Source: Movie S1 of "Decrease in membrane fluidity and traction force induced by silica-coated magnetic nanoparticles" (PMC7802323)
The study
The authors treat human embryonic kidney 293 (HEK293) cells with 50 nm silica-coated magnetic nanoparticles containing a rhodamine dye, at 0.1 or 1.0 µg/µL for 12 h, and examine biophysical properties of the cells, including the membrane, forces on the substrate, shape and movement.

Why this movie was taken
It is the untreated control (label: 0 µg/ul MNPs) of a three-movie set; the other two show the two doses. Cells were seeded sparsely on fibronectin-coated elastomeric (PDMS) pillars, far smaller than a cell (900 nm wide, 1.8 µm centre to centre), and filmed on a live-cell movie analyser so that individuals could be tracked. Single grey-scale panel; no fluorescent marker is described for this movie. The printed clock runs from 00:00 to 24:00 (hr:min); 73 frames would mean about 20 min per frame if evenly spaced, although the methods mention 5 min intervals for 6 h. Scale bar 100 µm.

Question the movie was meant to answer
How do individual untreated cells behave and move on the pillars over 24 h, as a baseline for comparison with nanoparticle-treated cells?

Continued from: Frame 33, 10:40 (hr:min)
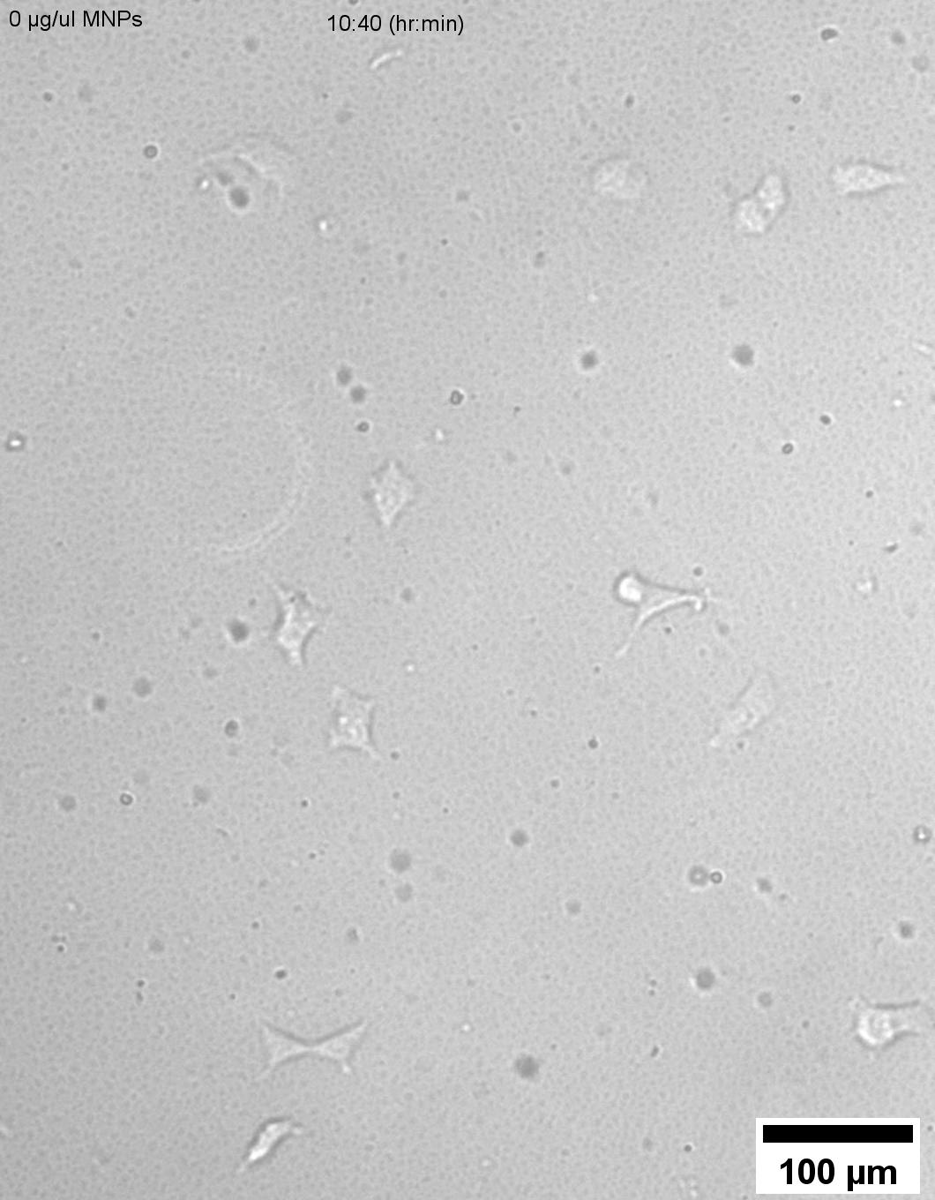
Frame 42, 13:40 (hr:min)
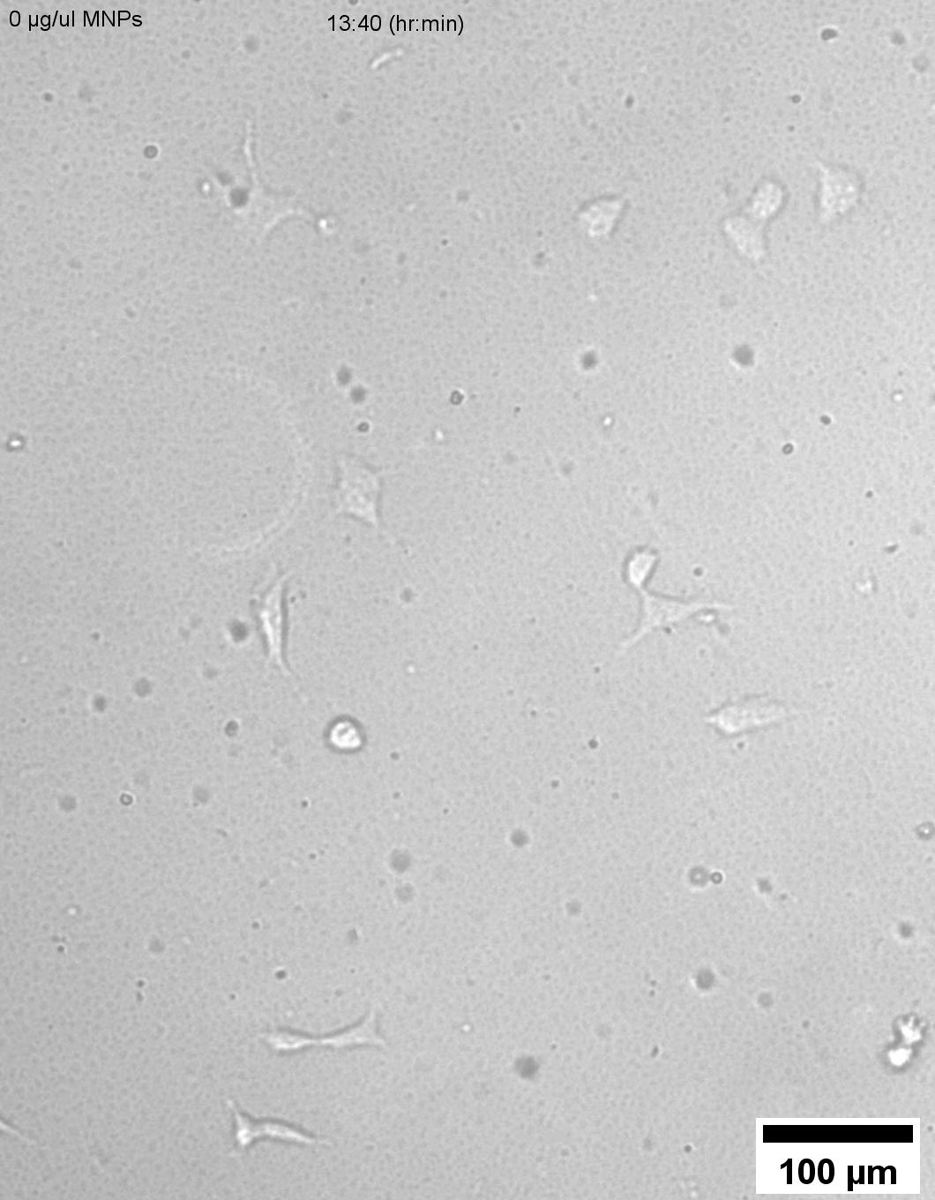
Two spread cells give up their flattened shape and divide. The images stamped 13:00, 13:20 and 13:40 appear to be out of order: the 13:40 arrangement follows most closely from 12:40 for most of the cells, so I read them as 13:40, 13:00, 13:20. In that order the lowest cell of the left-of-centre column is flat at 12:40, then a refractile sphere about 24 µm across, then two bright touching lobes, then one bright lobe with a tapering partner. Mitotic rounding, with adhesions dismantled [PMC9106588] and cortical tension raised, followed by cleavage and early respreading, fits this; simple detachment would not give two lobes. The cell near the scale bar rounds by 12:20, becomes two bright, knobbly masses, then a compact joined mass and at last two greyer, angular bodies. Blebbing division fits that better than apoptotic fragmentation.

The spindle's neighbour now has its own outline and a narrow contact with it, which weakens fusion. It grows paler and more angular, so its adhesions may be taking hold.

The earlier daughters spread yet stay touching, perhaps through cadherins. The upper-left cell trades its broad lamella for long thin arms, and one reaches a small bright particle and draws it about 10 µm inward. Most others reshape with little net travel. The dumbbell keeps its waist and puts out an arm toward the bottom cell.

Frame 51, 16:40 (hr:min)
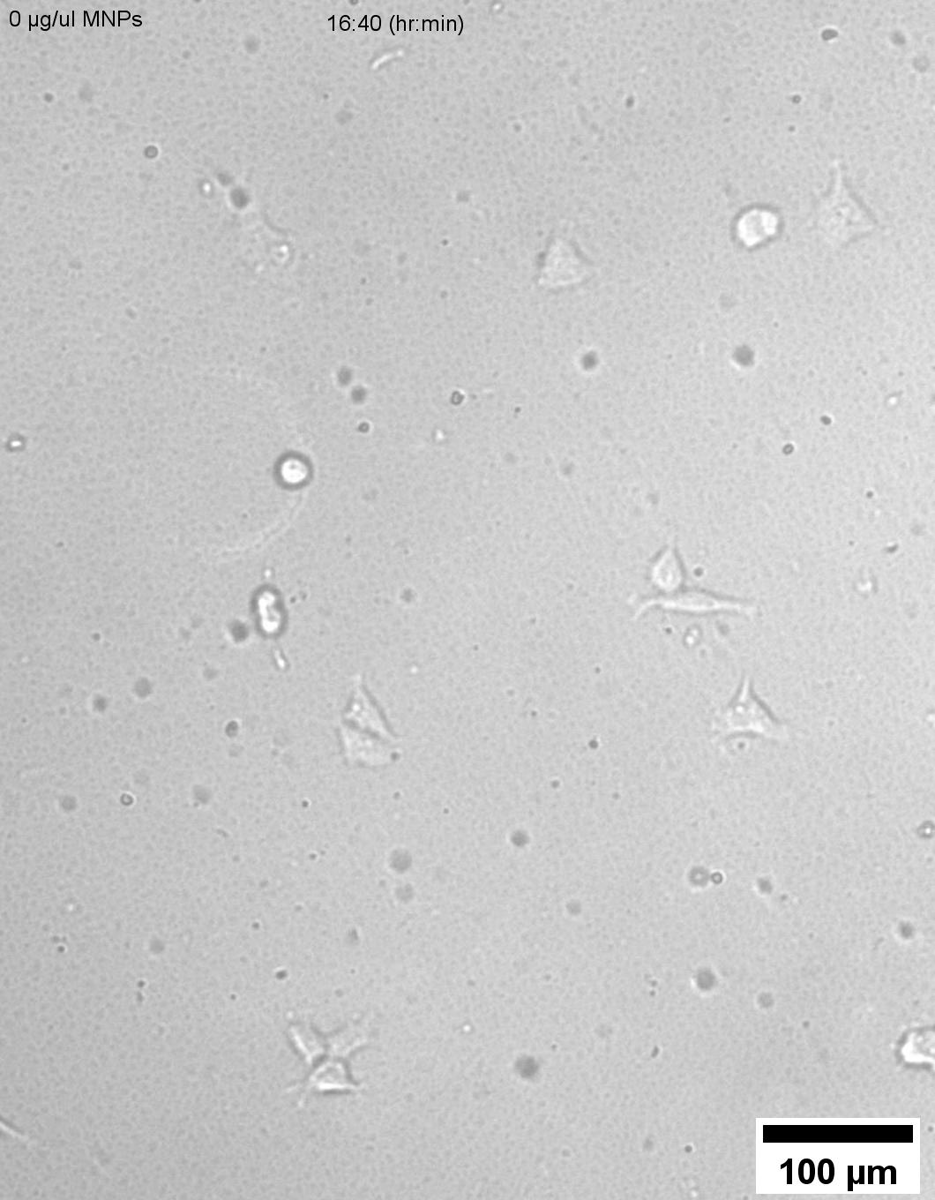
Both divisions are complete. By 14:00 the column's lowest cell is two touching, already angular daughters, so with the preceding images read in their likely order, mitotic tension was lost and adhesions regained within about an hour of the sphere, not in one step. The daughters stay joined at 16:40. The pair near the scale bar remains flattened and angular at the edge of view, which supports division with blebbing over apoptosis.

The other two cells of the column now round up. By 16:00 the middle one is drawn into a thin bridge about 130 µm long between its neighbours, then within 40 min it retracts into a two-lobed body with bright fragments near its ends, probably remnants of torn processes. The upper one is a refractile sphere by 16:20. Mitotic entry fits both; detachment is not excluded.

The earlier upper-right daughters draw together into one bright outline, with an internal cleft still visible to about 16:00, by overlap or by failed abscission. The bottom cell climbs to the dumbbell, and three bodies now meet there, so the single-cell reading of the dumbbell is weaker. The spindle's neighbour finally holds a tapered, spread shape. The upper-left cell has dragged the small bright particle about 30 µm from where it lay, which shows that its arms pull; whether it is stuck on or engulfed is unresolved.

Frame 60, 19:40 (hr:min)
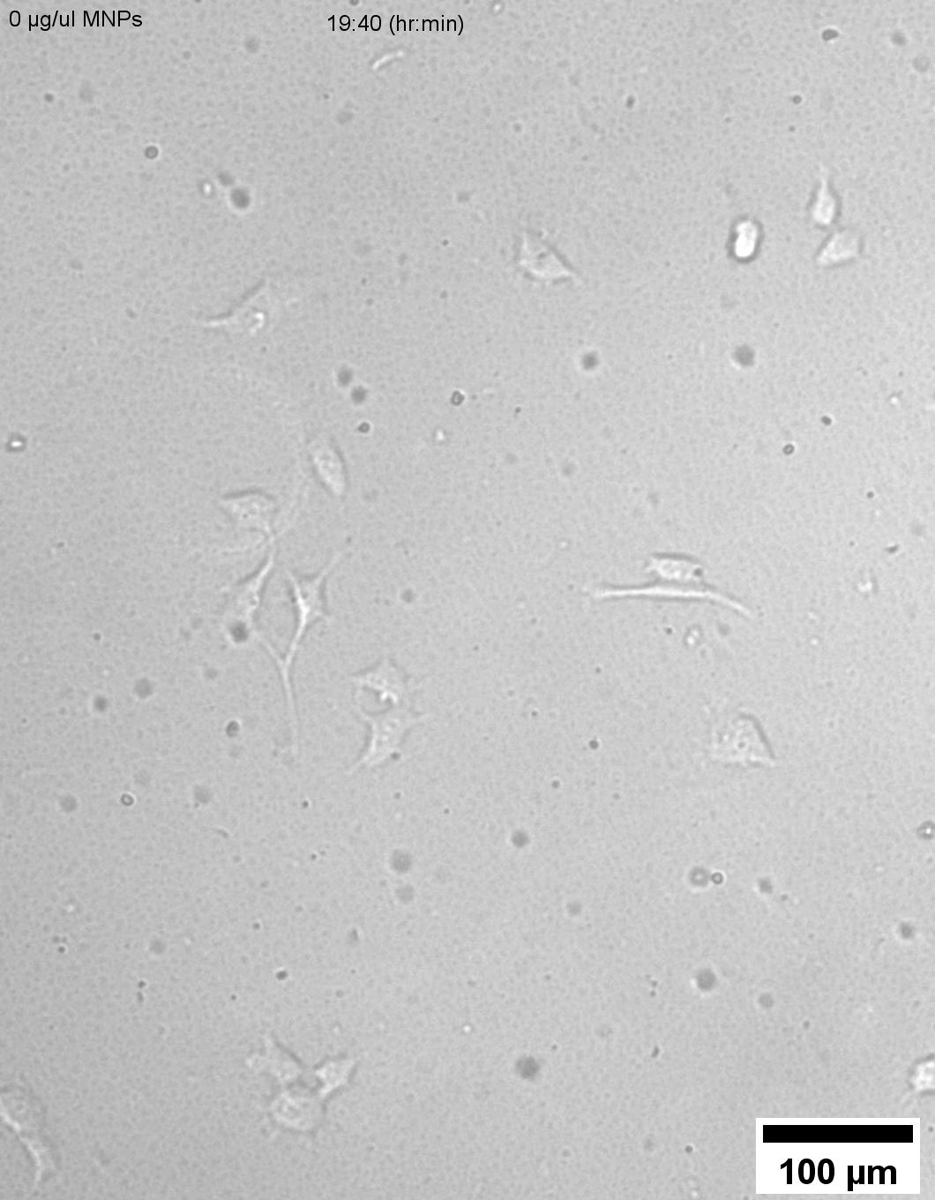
Both rounded central cells were dividing, so detachment can be dropped as the explanation. The middle one is already two elongated daughters at 17:00, and the upper one goes from two spheres at 17:00 to two angular cells at 17:20, meaning that cytokinesis, loss of mitotic tension and new adhesion took at most 40 min. The daughters then pull apart, touch again and move off: the upper two end about 60 µm apart, while the lower two still meet at a long shared tail. Sister contact here is therefore loose and reversible.

The spread upper-right cell shows the whole sequence: flat at 18:00, rounding at 18:20, a sphere at 18:40, two bright bodies at 19:00 and two greyer, flattening cells at 19:20. The bright outline beside it stays compact for about three hours, then elongates. If it holds the daughters born near 09:20, another mitosis would be early, so poor adhesion, failed separation or failing health is possible.

The upper-left cell crawls roughly 45 µm off its dark bodies, still carrying the small bright particle, so any anchorage they gave was temporary. The spindle lengthens to about 105 µm, its neighbour now lying parallel, and three bodies stay clustered at the former dumbbell.

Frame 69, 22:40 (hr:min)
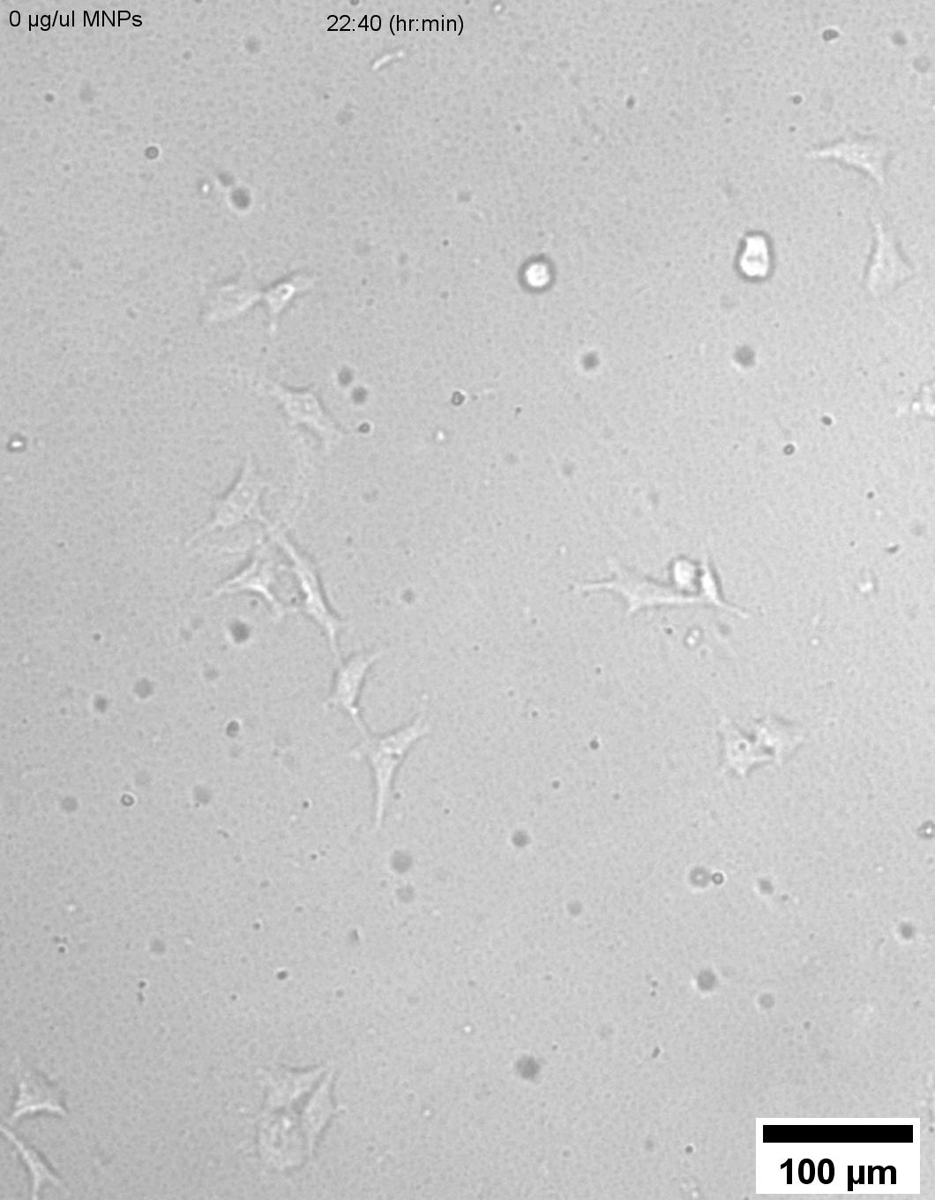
Division now dominates this control: three spread cells complete it within three hours, each rounding up, splitting and regaining adhesion as mitotic cortical tension falls. The upper-left cell is flat until 20:20, a sphere by 20:40, two bodies by 21:20 and two angular daughters by 21:40, one of which keeps the small bright particle. The lower-right cell is still spread at 21:20, rounds by 21:40, is two bright bodies at 22:20 and two touching, flattened cells by 22:40. The spindle's neighbour rounds by 21:20 and resolves at 22:00 into irregular lobes, then a thick and a tapered body. Its poor early attachment therefore did not prevent proliferation. The undivided spindle meanwhile broadens its body, keeping its long arms.

The cell between the upper-left and bright cells narrows by 22:00 and is a sphere by 22:40, probably entering mitosis. The persistently bright body shows a cleft or two lobes repeatedly, at 20:20–20:40 and again at 22:20–22:40, without ever separating or flattening. Two unseparated daughters or one binucleate cell, poorly attached or unhealthy, fit better than a new normal mitosis.

The upper-right sisters separate, touch again at 22:00 and end about 70 µm apart, while the bottom trio flattens without dispersing. A blebbing cell enters at the right edge from about 21:20.

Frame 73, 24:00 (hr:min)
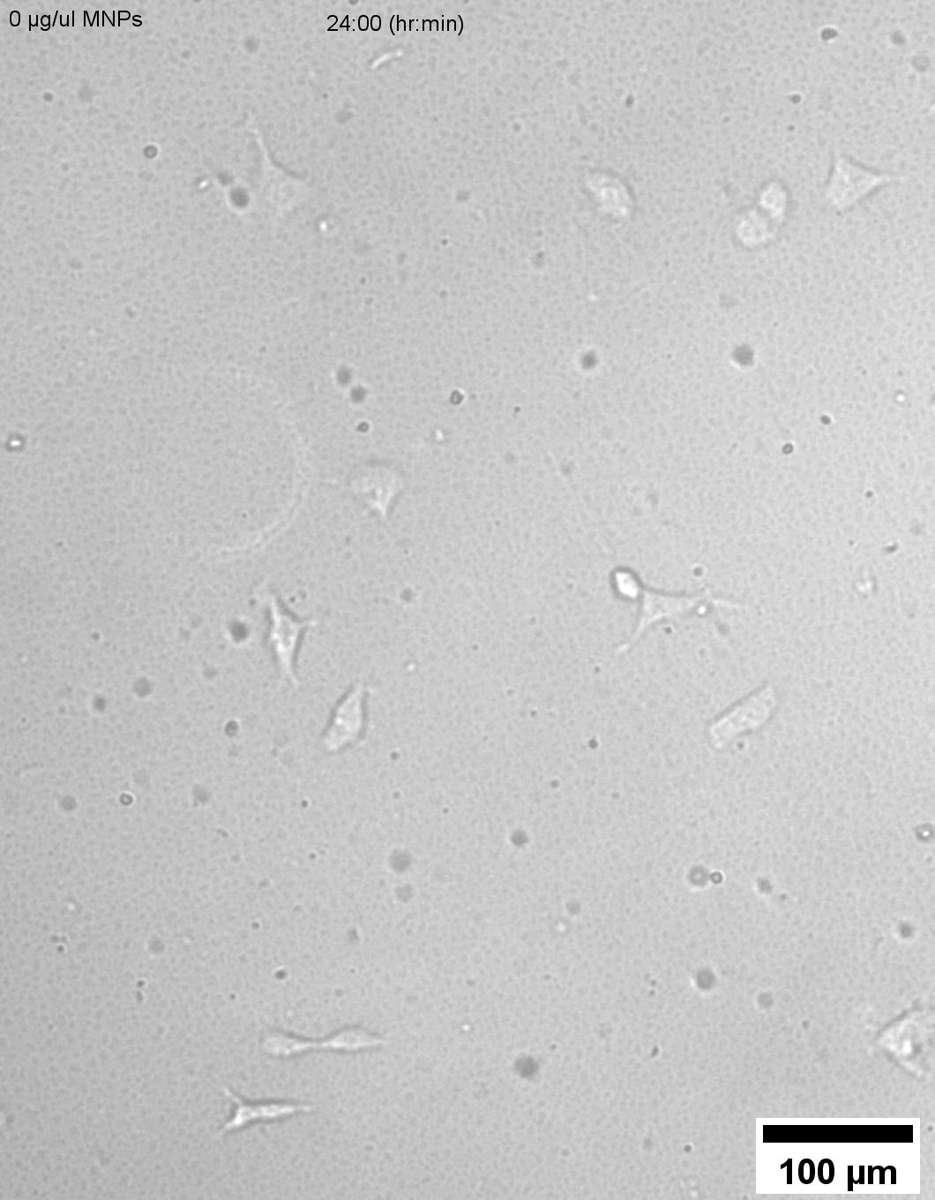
The control population keeps dividing and respreading up to 23:40. The sphere left of the persistently bright cell confirms its expected mitosis: two bright bodies by 23:00, still round and touching at 23:20, then greyer and angular at 23:40 as cortical tension falls and adhesions re-form. The lower-right daughters draw apart into tapered cells linked by a thin contact, and the upper-right sisters rejoin through a fine process. In the central chain, one cell stretches toward its lower neighbour until 23:20, then pulls back to a blunt end, probably as myosin tension outlasts a weak contact. The bright body becomes irregular but never flattens.

The 24:00 frame cannot be the next biological state: within 20 min several daughter pairs would have to become single cells and the upper-left cell return to its dark bodies. Its arrangement matches about 11:40 in almost every cell, including the dumbbell and the spindle's bright neighbour, so it is a misplaced earlier frame, not cell loss or fusion.

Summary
HEK293 cells probably grip the fibronectin-coated pillar tops through integrins, and spread when actin pushing and myosin pulling on those adhesions overcome cortical tension. At 00:00 most of the roughly fourteen cells are compact. Several are polarised by 03:00, while late attachers flatten only around 06:20–07:40. Spread cells then mostly swap protrusions, typically travelling 15–30 µm in three hours; the spindle stays anchored by long arms.

Division reshapes the population. The bottom cell, never spread, splits into two lobes at 06:40–07:00 but returns to one outline, and another unspread cell divides by 09:20. Spread cells follow: two around 13:00–14:00, two neighbours by 17:20, then five more between about 19:00 and 23:00. They round up as adhesions presumably loosen and cortical tension rises, split, and usually flatten again within 20–60 min. Sisters separate and touch again, so their contacts are loose. The 24:00 frame shows undivided cells back in their positions of about 11:40, so it is misplaced and I take 23:40 as the biological endpoint.

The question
The movie answers this partly. Untreated cells attach at different times (00:00, 04:20, 07:40), reshape continually with modest net travel, and most divide and respread: ten clear divisions among about fourteen starting cells (09:20, about 13:00–14:00, 16:40–17:20, 18:20–23:40). Movement is intermittent: one cell shifted about 35 µm by 03:00 and the upper-left cell crawled roughly 45 µm between 16:40 and 19:40, while the spindle hardly moved. A migration baseline should therefore treat attachment, interphase and division separately.

The time axis also limits it. The 05:40 image repeats 05:20, the images stamped 13:00, 13:20 and 13:40 fit best in the order 13:40, 13:00, 13:20, and the last frame is out of place. Tracks taken through these points would give false jumps, and I found no such faults in the two treated movies. About fourteen cells, some leaving or entering view, give only estimates. Pillar forces are not resolved, and one control cannot show any nanoparticle effect.

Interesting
1. Two cells that split without having spread, the bottom one (06:40) and the upper-right one (09:20), end up inside a single outline. The upper-right pair rounds up again by 16:40, keeps a visible cleft at times and never flattens. I am sure of the two bodies, unsure of the merger. In fibroblasts, weak adhesion or a soft matrix blocks abscission and leaves binucleate cells [PMC4571092, PMC6702736], but that study found mesenchymal stem cells less sensitive to softness, so it may not hold for HEK293. Overlap or poor health remains possible. Membrane and nuclear labels with a death dye would distinguish these, and tracking more unspread cells would show whether prior spreading matters.

2. Sisters part and rejoin, sometimes across a thin process (17:20–23:40). This could reflect weak cadherin adhesion, chance encounters or a persistent midbody bridge. The recontact is clear, its cause is not. Labelled cadherin and midbody, plus cadherin blockade, would test it.

3. Nine of the ten clear divisions fall after about 12:40, and two central neighbours round and divide almost together after one bridges the gap between cells. Recovery from seeding might partly align the cycles, or the neighbours might be related; chance is plausible with so few cells. My confidence is low. FUCCI reporters and lineage tracking from before seeding, with varied seeding times, would test it.

